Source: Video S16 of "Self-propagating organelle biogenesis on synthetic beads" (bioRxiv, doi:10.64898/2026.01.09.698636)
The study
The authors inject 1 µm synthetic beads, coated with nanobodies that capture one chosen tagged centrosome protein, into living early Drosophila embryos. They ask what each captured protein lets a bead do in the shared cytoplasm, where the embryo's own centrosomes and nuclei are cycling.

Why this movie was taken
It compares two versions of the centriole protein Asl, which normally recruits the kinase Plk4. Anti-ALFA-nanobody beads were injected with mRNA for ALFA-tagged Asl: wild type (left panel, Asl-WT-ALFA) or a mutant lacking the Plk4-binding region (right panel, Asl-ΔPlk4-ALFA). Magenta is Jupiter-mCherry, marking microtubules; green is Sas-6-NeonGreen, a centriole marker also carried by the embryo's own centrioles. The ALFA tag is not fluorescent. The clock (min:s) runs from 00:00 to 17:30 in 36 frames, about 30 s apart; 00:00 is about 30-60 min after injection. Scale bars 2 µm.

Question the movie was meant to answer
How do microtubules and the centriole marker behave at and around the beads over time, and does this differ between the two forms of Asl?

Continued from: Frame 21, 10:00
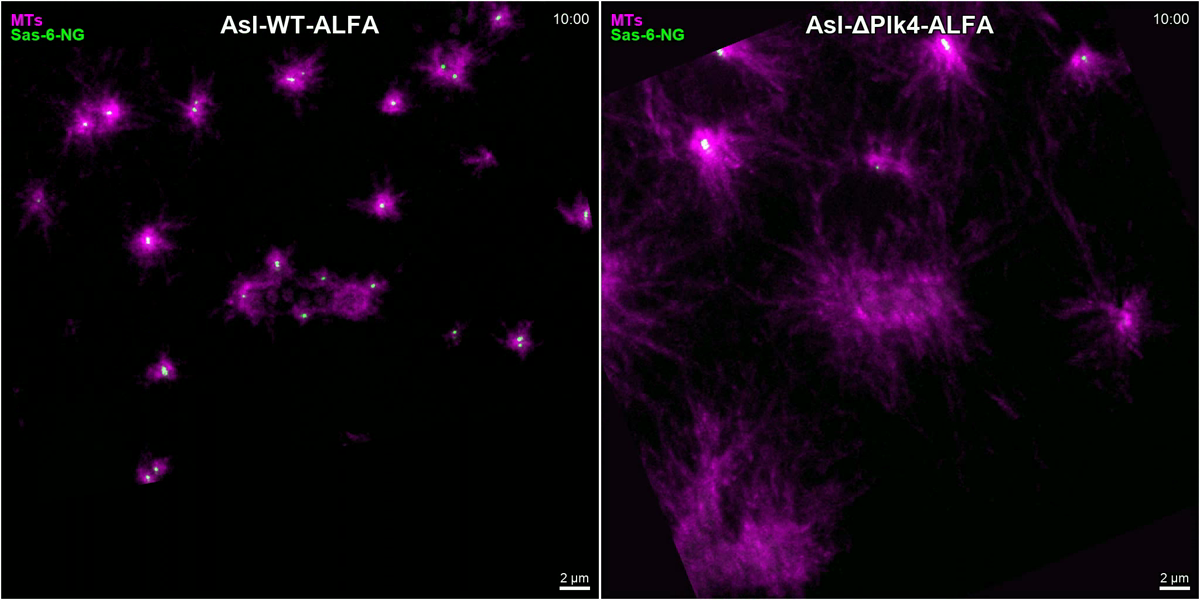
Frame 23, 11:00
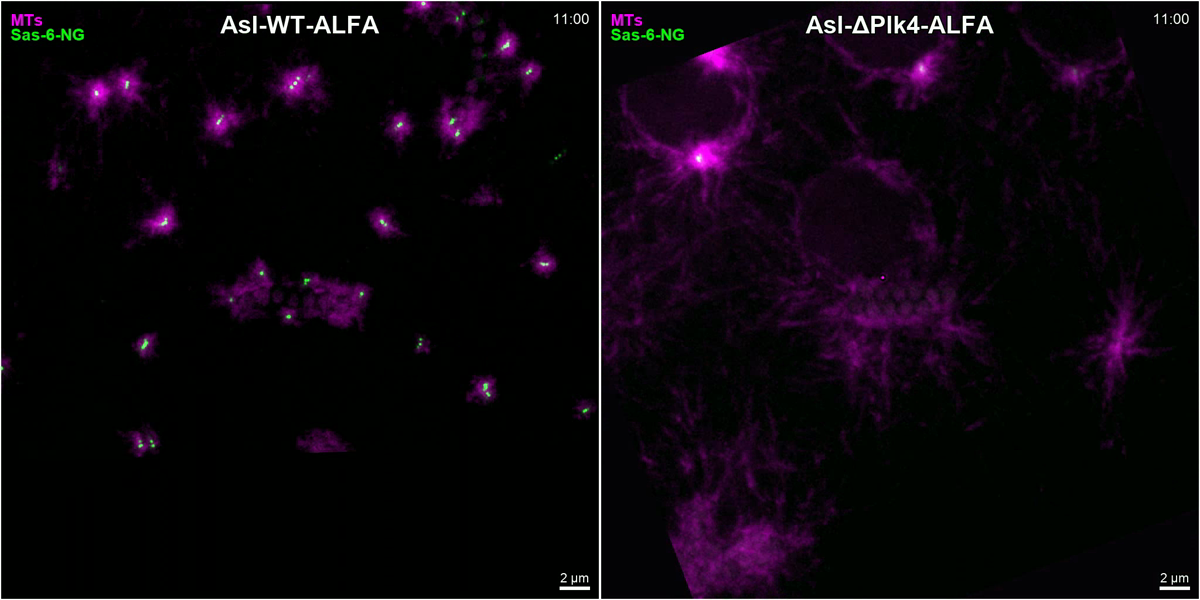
The Asl-ΔPlk4 embryo now shows clear interphase-like nuclear organisation. Microtubules line large, dark, rounded nuclei, and the bright centrosome pair sits at opposite sides of one nucleus, which strengthens the reading that the pair was migrating around it. The mutant beads lie directly against a neighbouring nucleus, opposite a native microtubule cap. Their fibres probably engage the nuclear surface, perhaps through dynein, but simple crowding could also bring them together. Their array thins until individual beads are resolved, while longer fibres persist mainly on the side away from the nucleus. A second mutant cluster also loses about a third of its microtubule signal, so a cell-cycle change probably adds to any focus shift. An isolated speck at the bead-nucleus border appears only at 11:00, so I would not count it as a Sas-6 focus.

In the Asl-WT embryo, microtubules also decline: the row's halo loses over a third of its signal and the divided free aster shrinks by about a fifth, although Sas-6 stays bright. Both embryos may therefore be approaching mitosis at nearly the same time. The bead row retains about five Sas-6 foci. The flank body's tuft merges further into the halo, so it is not being released. Several free asters carry paired or multiple Sas-6 dots, though movement blur remains possible.

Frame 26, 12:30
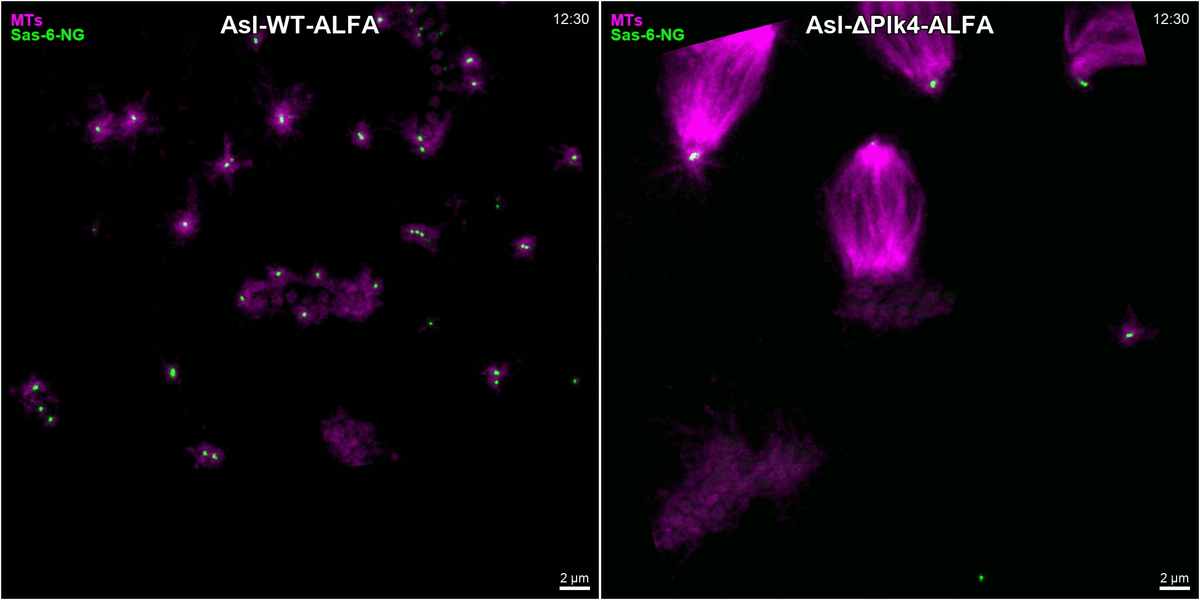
The Asl-ΔPlk4 embryo enters mitosis, and the mutant beads take up a spindle-pole position. At 11:30 microtubules thicken at the bead-facing side of the adjoining nucleus and at its opposite cap. By 12:00 fibres fill the nuclear region while its outline persists, as expected because the nuclear envelope does not fully break down in these embryos (PMC8767211), and by 12:30 they form a bipolar spindle about 9 µm long. The pole away from the beads is tapered with Sas-6 at its tip, so it probably has the native centrosome. The pole against the beads is blunt, several micrometres wide and has no Sas-6 focus, as if built along an extended surface rather than at a point. Asl-organised pericentriolar material on the beads could nucleate or anchor this pole, but chromatin-driven assembly or an out-of-focus centrosome remains possible. The beads' long fibres vanish as the free native aster also shrinks, consistent with mitotic loss of astral microtubules.

In the Asl-WT embryo, free asters shrink further to compact clouds, with the divided aster down by roughly another quarter. With no spindle in view this suggests, but does not prove, mitosis there too. The row keeps about five Sas-6 foci within its halo, without further release.

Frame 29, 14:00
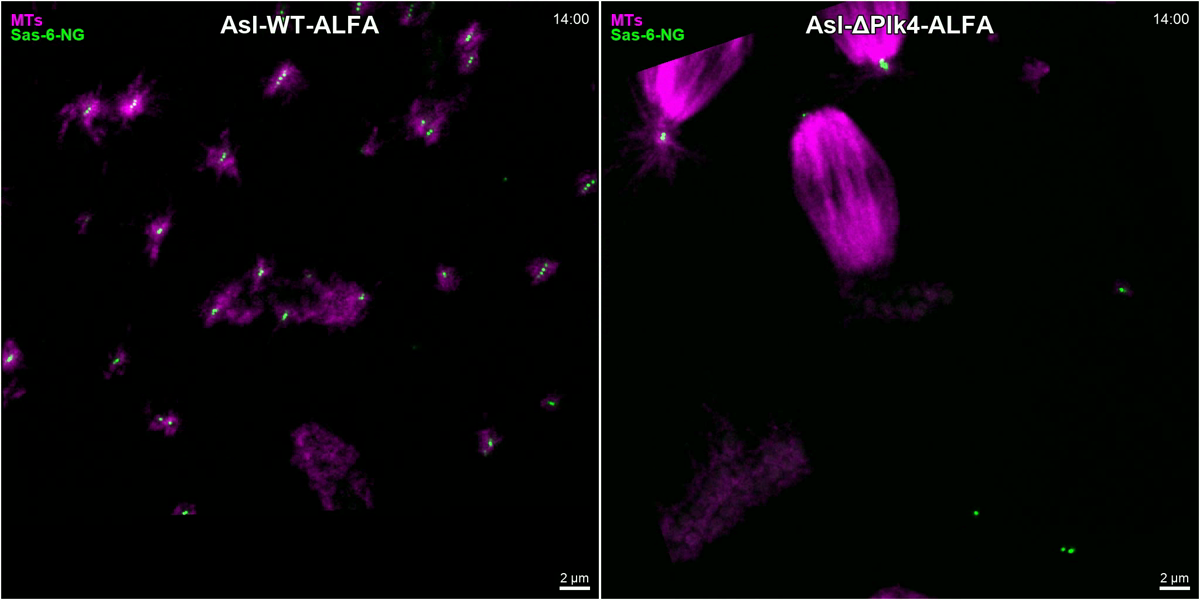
The spindle beside the Asl-ΔPlk4 beads matures, probably towards metaphase. It lengthens from about 9 to 11 µm by 13:00 and then holds, so this is more likely spindle assembly than anaphase elongation. Its fibres become denser and more parallel. Sas-6 now sits on the shoulder of the far pole, briefly as two dots, while that pole broadens, suggesting its centrosome is poorly integrated.

The mutant beads' microtubules reach a low. The near-total loss at 13:30 is largely focus, since most bead bodies disappear too, but when the beads return at 14:00 their halo is still weak and slightly apart from the spindle. The second mutant cluster keeps a compact halo, about a quarter dimmer than at 12:30. The near pole stays intact meanwhile, which weakens the idea that bead-nucleated microtubules sustain it, although the beads may have helped build it. A free Sas-6 body loses its aster while a distant spindle pole extends longer astral fibres, so native organisers also differ. The beads still lack a distinct Sas-6 focus.

In the Asl-WT embryo, the row's halo loosens and thins centrally, but four or five Sas-6 foci remain. The flank focus again carries a protruding tuft, without release. Another bead cluster still has microtubules but no clear focus.

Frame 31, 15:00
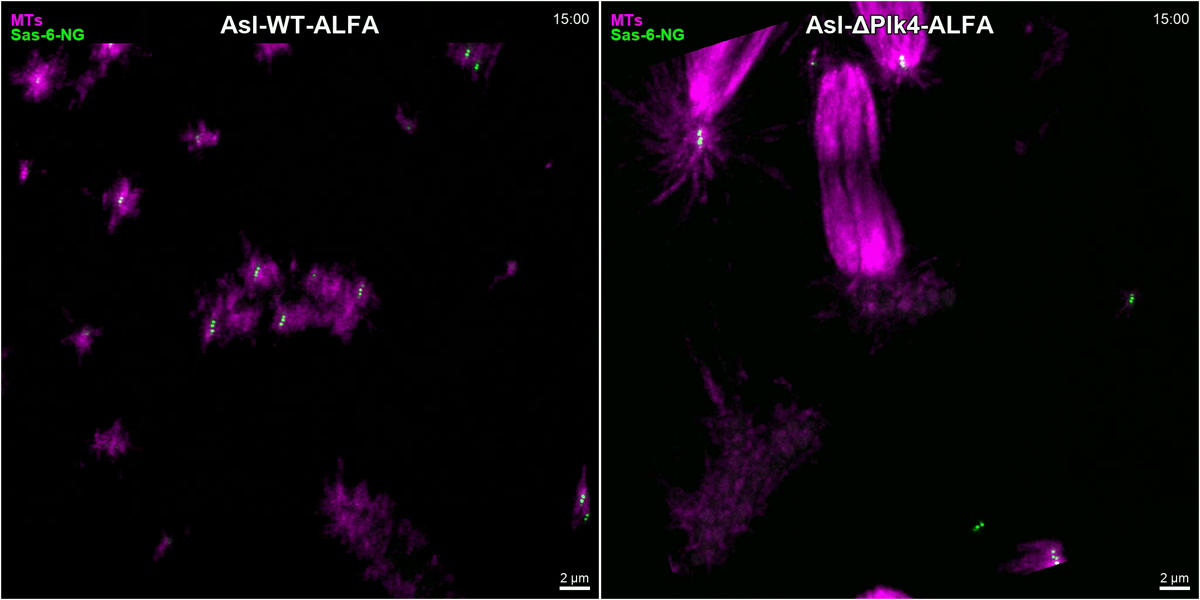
The spindle beside the Asl-ΔPlk4 beads probably enters anaphase. It lengthens from about 11 to 14 µm, narrows, and by 15:00 its microtubules form two half-spindles divided by a thin dark band, as expected if anaphase B sliding pushes the poles apart. The blunt pole stays against the beads while the opposite pole moves away, so the beads may hold it, although the view may simply follow the beads. The near pole still has no visible Sas-6, and the far pole's Sas-6 lies just off its edge, so elongation does not appear to need well-seated centrioles at both poles.

Fine fibres regrow around these beads and from another mutant cluster as a native aster extends long fibres, repeating the earlier mitotic-exit response. Neither cluster shows a distinct Sas-6 focus.

In the Asl-WT embryo, the row's halo gains microtubules over the same minute, its signal rising by about two-thirds as short fibres roughen its edge. This matches the mutant beads' timing and probably reflects the same cell-cycle change, although movement blur contributes. Four bright Sas-6 foci and a fainter fifth remain, without release. Its free asters vary in visibility as they drift, probably through focus.

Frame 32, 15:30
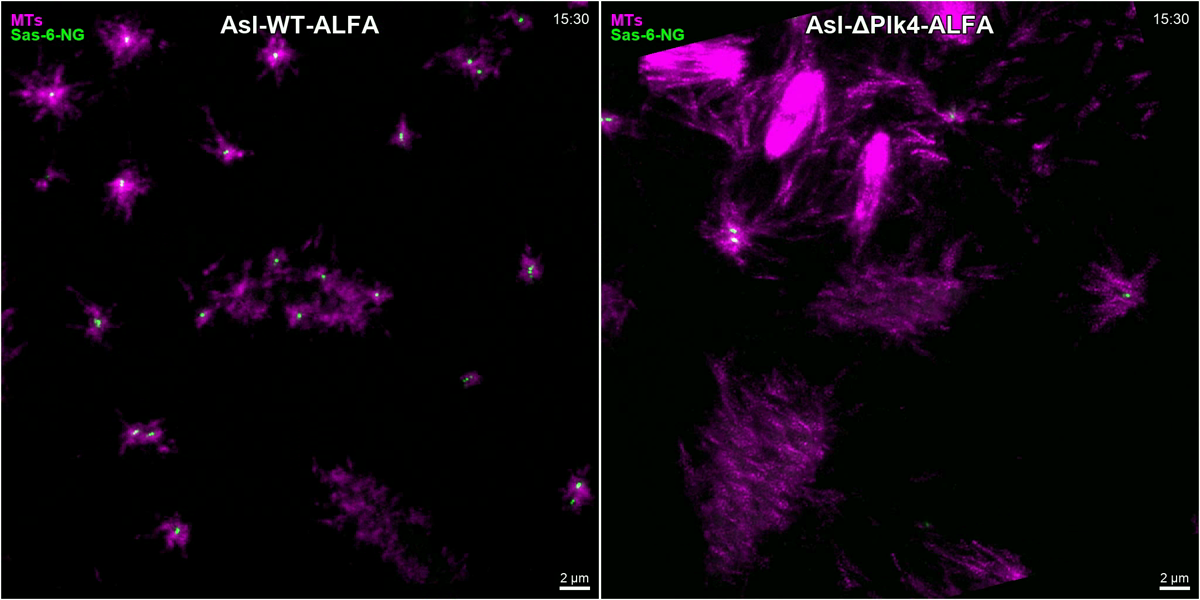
The Asl-ΔPlk4 embryo moves rapidly from anaphase into telophase. The spindle beside the beads loses its two broad half-spindles and leaves a narrow, tapered bundle, probably a central spindle seen obliquely. A neighbouring spindle compacts into a dense spindle-shaped bundle with a thin dark midline, as expected if antiparallel overlaps are being bundled. Its probable pole, a native aster with two Sas-6 dots, lies beyond a dark gap where a daughter nucleus may be reforming.

The blunt pole against the beads has dispersed, so any hold they had on it was temporary. The beads now carry denser, partly aligned fibres, and the larger mutant cluster does too, repeating the mitotic-exit response without a distinct Sas-6 focus.

In the Asl-WT embryo, free asters extend sharper radial fibres around Sas-6, with focus probably helping. The row's halo breaks into short fibres, exposing about five Sas-6 foci, several at its edges with local tufts. None clearly leaves, and the extra focus may have rotated into view.

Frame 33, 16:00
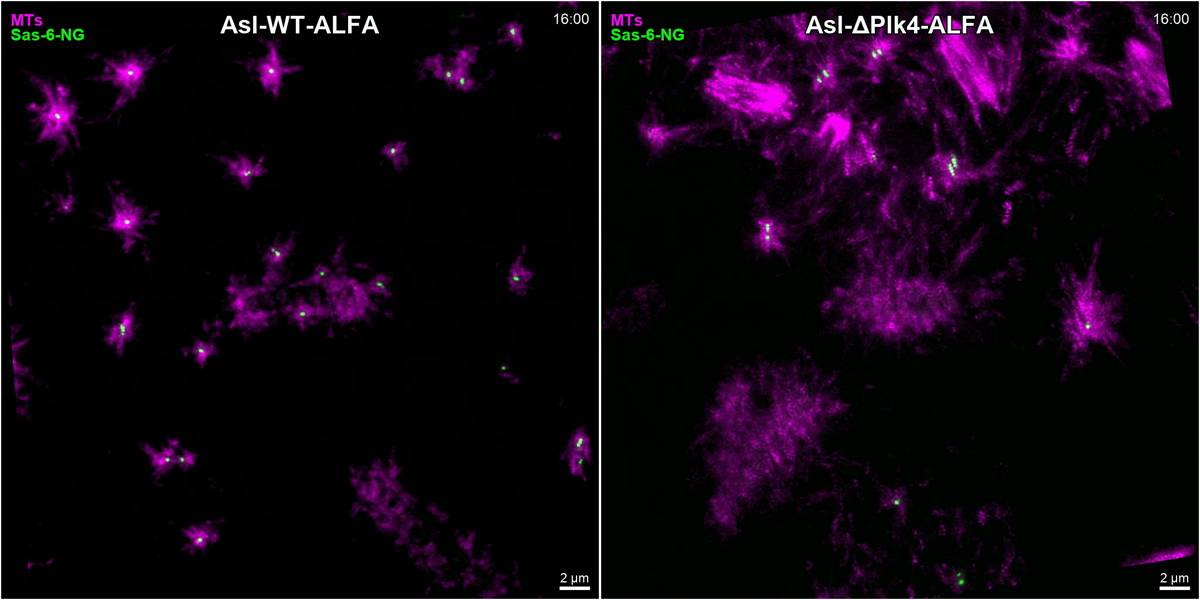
A third Sas-6-marked body probably leaves the Asl-WT bead row. The focus at one end shifts by about 2 µm while the other row foci barely move, and it now sits in its own small aster with little or no halo linking it to the beads. Neighbouring asters drift partly the same way, so flow may help, but the row does not follow. The flank focus also protrudes further in its tuft but stays tethered. Attached Sas-6 bodies thus seem able to organise microtubules before they leave.

In the Asl-ΔPlk4 embryo, spindle remnants loosen, and one curves beside a dark area, perhaps a reforming nucleus. Rows of dots now appear in microtubules as well as Sas-6, confirming movement during imaging rather than centriole multiplication. Both large mutant clusters lose their aligned fibres for finer, diffuse halos, while a native aster extends longer ones. Two Sas-6 spots lie in a looser microtubule network below, possibly native centrioles; neither large cluster has a distinct focus.

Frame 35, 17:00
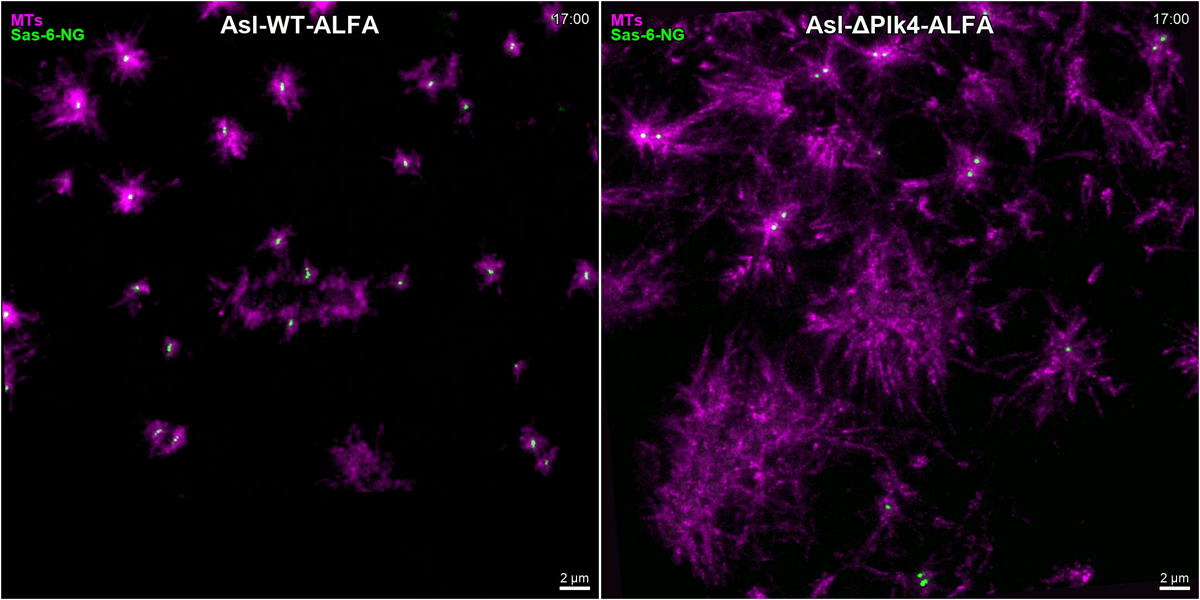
The Asl-ΔPlk4 embryo completes its return to an interphase-like state, and its beads respond strongly. Spindle remnants disperse, round microtubule-free spaces with microtubule-lined edges appear, probably reforming nuclei, and native asters extend longer fibres. In both large bead clusters, diffuse halos become broad radial arrays reaching several micrometres, through 16:30 to 17:00. This second round of growth fits falling mitotic kinase activity acting on pericentriolar material that Asl can still organise without Plk4 binding. Neither cluster has a distinct Sas-6 focus. By contrast, several native asters carry two discrete Sas-6 dots about 1 µm apart, now free of movement rows, consistent with centrioles separating at mitotic exit.

In the Asl-WT embryo, two more bodies probably leave the bead row. The Sas-6 focus at the other end moves about 1.5 µm outward while the row shifts the opposite way, leaving it in a small tuft with a narrow gap. The long-attached flank focus also pulls away: the neck joining its tuft to the halo at 16:00 thins to a narrow gap or weak contact by 16:30-17:00, and its distance from the focus on the opposite flank grows by about 1 µm. Two other flank foci remain attached.

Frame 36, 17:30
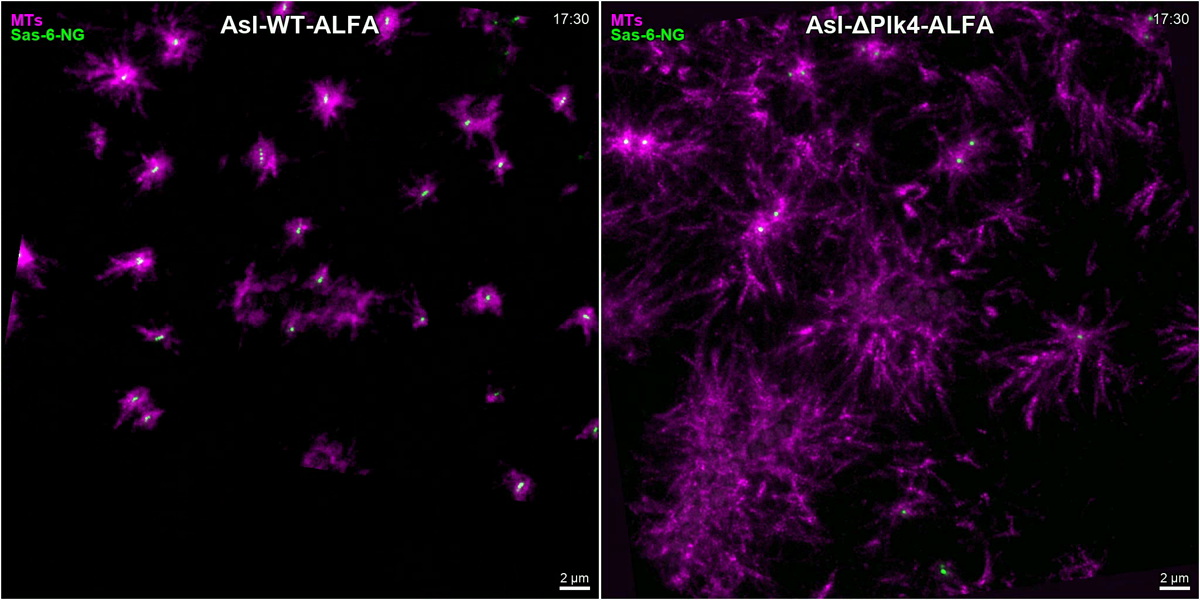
The last interval strengthens two releases in the Asl-WT embryo. The Sas-6 body beyond the end of the row moves about 1 µm further out with its own microtubule tuft. The flank body is now a compact free aster with a clear dark gap to the halo, making it the fifth probable release and showing that a body visibly attached for many minutes can leave. The whole field rotates by roughly 10°, which explains most distant asters' displacement but not these added distances. Two flank Sas-6 foci remain attached, while the row's halo thins and fragments. A free Sas-6 pair nearby widens to about 1.5 µm and each body holds its own aster, as expected of separating centrioles.

In the Asl-ΔPlk4 embryo, both large bead clusters extend longer, more clearly radial fibres, as does a native aster, continuing the interphase-like growth. Two native Sas-6 pairs widen from about 1 to 1.5 µm, supporting centriole separation, yet neither cluster gains a distinct focus.

Overall, beads with either Asl form organise microtubules, probably through pericentriolar material. Only Asl-WT beads visibly carry and apparently release Sas-6-marked bodies, fitting Plk4-dependent centriole assembly, although assembly itself was never seen. Microtubules in the two embryos fall and regrow almost in step, but with one embryo each, and different bead numbers, the larger mutant arrays need not mean stronger microtubule organisation.

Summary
Early Drosophila embryos share one cytoplasm, so Asl-coated beads meet the same regulators as native centrosomes. Asl normally recruits Plk4, which promotes Sas-6 cartwheel assembly, and helps recruit microtubule-nucleating pericentriolar material.

In the Asl-WT embryo, the bead row has microtubules and Sas-6 foci from 00:00. Foci become centres of small microtubule tufts while still attached. One Sas-6 body separates at 04:00-05:00 and a second moves off the other end at 05:00-07:30. Three more probably leave at 15:30-17:30, including a flank focus long attached. Only about two foci remain visible on the row at 17:30. Away from the beads, a free aster splits into two Sas-6-centred asters about 2 µm apart (06:30-09:00).

In the Asl-ΔPlk4 embryo, the beads organise microtubules without a distinct Sas-6 focus. Nearby spindles pass through anaphase and telophase at about 02:00-04:00, and the bead array expands. Native centrosomes then separate around a nucleus. Around the next mitosis (10:30-15:00) the bead array shrinks, then regrows into radial arrays by 17:30. WT asters change almost in step: small at 01:00-04:00, large at 05:00-10:00, small at 11:30-13:30, then regrowing. Falling mitotic kinase activity probably permits this growth, in beads as in native asters.

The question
The movie answers partly. Both Asl forms support microtubule organisation at beads (00:00, 10:00, 17:30), so this does not require Plk4 binding. The Sas-6 difference is clear: WT beads carry discrete foci and release at least one (04:00-05:00, with four later candidates), whereas mutant clusters never show a distinct focus, although native centrioles there are labelled. This fits Plk4-dependent formation of centriole-like bodies.

However, WT foci exist from the first frame, so assembly was not seen, and native centriole capture is not excluded. Foci also leave focus. The WT embryo shows no spindles, so its stage is inferred from asters alone. With one embryo per form and different bead numbers, array sizes cannot be compared.

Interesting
1. Mutant bead arrays shrink around one mitosis and expand after two (03:00-06:30, 15:00-17:30), and WT asters follow a similar rhythm. Bead-bound material may respond to the cell cycle without centrioles. Fairly confident, since two mutant clusters agree, though focus contributes. Test: image γ-tubulin and Cnn on beads with a cycle reporter, then arrest embryos with Cdk1 inhibitor or stable cyclin B.

2. A spindle forms with a broad pole, lacking visible Sas-6, against mutant beads (12:30-15:00) and apparently reaches anaphase; its other pole has native Sas-6. Beads might replace a centrosome, but chromatin could build this pole, and it persists when the halo weakens. Low confidence. Test: image chromosomes and full volumes, ablate the beads, and compare uncoated beads.

3. WT Sas-6 bodies organise tufts before leaving, and the five probable releases fall in two windows (04:00-07:30 and 15:30-17:30) when microtubules regrow, with none seen between. Release may resemble centriole disengagement, which in these embryos occurs towards the end of mitosis (PMC8767211), or growing asters may push or pull bodies free. Moderate confidence in the timing, low in the cause. Test: track Cnn and Sas-6 in volumes with a cycle reporter, and inhibit dynein, microtubules, Polo or separase.

